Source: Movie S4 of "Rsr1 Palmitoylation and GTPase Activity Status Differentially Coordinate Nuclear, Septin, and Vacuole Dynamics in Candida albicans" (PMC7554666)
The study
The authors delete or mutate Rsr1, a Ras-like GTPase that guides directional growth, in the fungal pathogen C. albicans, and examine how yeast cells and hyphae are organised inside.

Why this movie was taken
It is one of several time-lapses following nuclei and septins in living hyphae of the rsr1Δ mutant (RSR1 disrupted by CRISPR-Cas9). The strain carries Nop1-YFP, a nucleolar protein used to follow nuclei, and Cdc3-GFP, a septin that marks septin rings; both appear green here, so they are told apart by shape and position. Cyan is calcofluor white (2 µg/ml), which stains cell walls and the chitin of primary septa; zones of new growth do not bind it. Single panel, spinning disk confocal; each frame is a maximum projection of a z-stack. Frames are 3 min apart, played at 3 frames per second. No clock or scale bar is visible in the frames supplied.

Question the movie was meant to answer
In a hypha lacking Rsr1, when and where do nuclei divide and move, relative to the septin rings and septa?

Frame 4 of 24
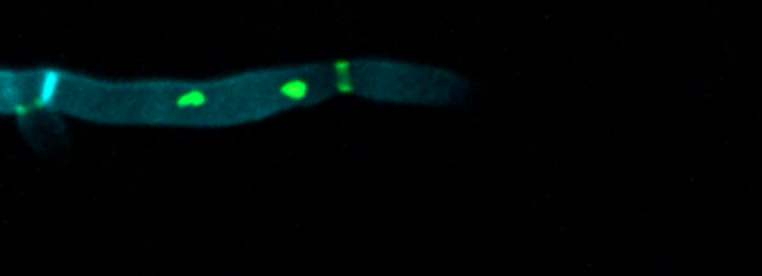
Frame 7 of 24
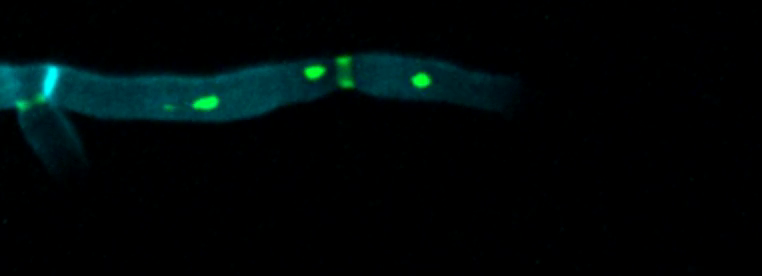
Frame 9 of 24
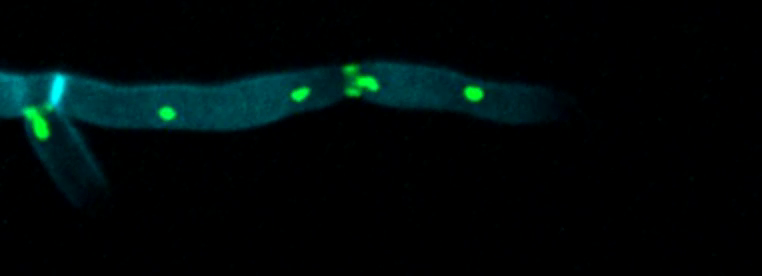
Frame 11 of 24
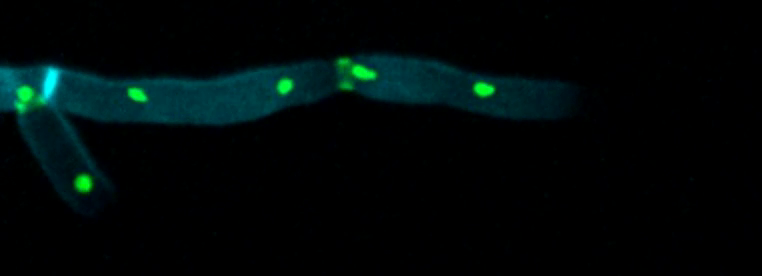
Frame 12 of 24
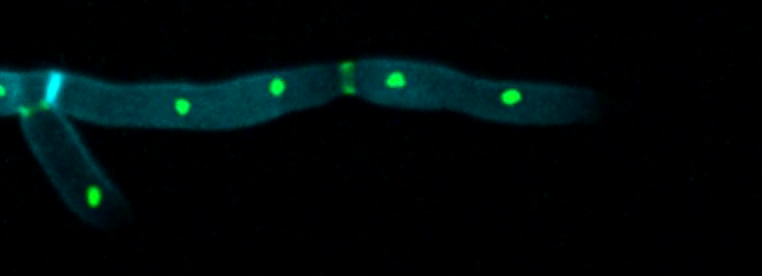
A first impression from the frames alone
A nucleus goes through the ring, divides at or beyond it, sends a daughter back, and that daughter then crosses again. The Nop1 body is behind the ring in frame 5. In frame 6 it is stretched on the tip side with a small leading fragment. In frame 7 there is one body on each side, and by frame 9 the rear one appears on the tip side. One lineage thus seems to cross the septal plane three times in about 12 min. In wild-type hyphae division was seen behind the ring with one sister crossing forward, so overshoot, return and re-entry would be a distinct route. It suggests the ring neither anchors the spindle nor blocks passage before septation.

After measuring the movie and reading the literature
Daughter nucleus recrosses septin ring: already reported
In one Candida hypha lacking Rsr1, a nucleus passes the septin ring, divides, and one daughter slips back behind the ring and then crosses again, which the source paper itself describes for this movie.

Wild-type Candida albicans hyphae usually divide the nucleus behind the septin ring and send one sister through it; none of 42 divisions in the parent strain straddled the septal plane. The first reader saw a different route here, and the pixels bear it out for one nucleus in one hypha. DNA and spindle were not labelled, and no control movie was supplied, so what follows concerns the nucleolar marker only.

In frame 5 both nucleolar bodies lie behind the ring. In frame 6 one remains behind (46k signal units) and a stretched body with a leading fragment lies on the tip side. In frame 7 bodies of 38k and 36k sit on either side of the ring while the rear nucleus is still undivided, so the pair are daughters of the one that crossed. The rear nucleus divides a frame later into two 25k sisters, which stay behind. The returned daughter touches the rear face of the ring in frame 8, its tip face in frame 9, and is clear ahead in frame 10. It touches the ring again in frame 11 and then moves on.

The last crossing is the least secure step. Bright signal matches the returning daughter across frames 8 and 9 (29.6k, 26.4k) better than the nearest rear sister (10.1k, 16.6k). But ring overlap inflates touching bodies, another brightness measure does not separate them in frame 9, and the difference has gone by frame 12. A swap would also need two nuclei to pass each other within three minutes.

The return need not be a separate journey. The frame-6 body lies near the midpoint of the frame-7 sisters, about 22 pixels past the ring, and the rear nucleus does the same (two divisions). A spindle lengthening there would push one daughter back. This is inference, and rear chromatin may never have cleared the ring in frame 6. The movie shows an unclosed ring being passed both ways; it does not test spindle anchoring.

Return and re-entry occur in 0 of 3 other movies, viewed in full; passage then return of a daughter occurs in 1 of 3, S5.

The source paper reports the event fully: its third abnormal pattern, the movie legend ('temporarily migrates into the mother cell before re-entering') and Fig. 4C. It links two-way crossing to delayed contraction. Fig. 5 and Fig. S1 add ring and septum defects, not tracks. Fig. 4C has the rear nucleus overtake the front one; signal totals favour otherwise, but the two touch in frame 5. The finding is real and not new.

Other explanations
1. The frame-7 body behind the ring came from the other nucleus. Against: that nucleus is still present undivided in frame 7 (40.8k) and gives two 25k sisters in frame 8; the front nucleus would lose half its signal. About 0.03.
2. The frame 8-9 crosser was the rear sister at x=254 while the ring-touching body moved back. Against: it would have to pass the other nucleus in one gap, and bright signal would have to swap (10.1k to 26.4k; 29.6k to 16.6k). For: ring overlap inflates the touching bodies, brightest-pixel means are equal in frame 9, and the difference has gone by frame 12. About 0.08.
3. Division straddled the ring and only the nucleolus was displaced forward in frame 6. For: Nop1 can lag or stretch and rear chromatin could lie at or behind the ring. Against: the body lies wholly tipward near the sister midpoint, and S5 shows a whole nucleolar body well beyond the ring before return. Untested; about 0.25. It would cut three chromatin crossings to one for this daughter and does not conflict with the Nop1 sequence.
4. Projection or ring signal mistaken for a nucleus. Against: bodies peak at about 200-233 against 110-150 for the ring, and are clear of it in frames 7, 10 and 12. Under 0.02.

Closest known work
PMC7554666 (source, opened): same movie, same event, same reading. Nothing of the observation is left as new.
PMC4767323 (opened): wild-type parent strain, same markers, 1 frame/min; 0 of 42 divisions across the septal plane; one sister stayed, the other crossed, often with a delay at the ring. No return or re-entry described.
PMC5365125 (passages read): in Cdc20-depleted S. cerevisiae, chromatin and spindle repeatedly transit the bud neck while the nucleolus does not. Differs: arrested before anaphase, not a separated daughter.
PMC5797091 (passages read): C. albicans int1ΔΔ sep7ΔΔ yeast; a nucleus often enters the bud before both divide, and multinucleate cells arise; no re-entry in the passages read.
Finley and Berman 2005, the source's ref. 12 for spindle-driven retrograde movement, was searched for and not found, so not read.

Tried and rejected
Returned body from the rear nucleus: rejected by the signal budget. Re-entering nucleus was a rear sister: disfavoured, not excluded. Frame shake or duplicates: rejected. Ring-subtracted totals for touching bodies, by fixed window and then by fitted ring template: both overestimate, so not used as absolute values. Re-entry searched for in every frame of S2, S3 and S5: none seen.

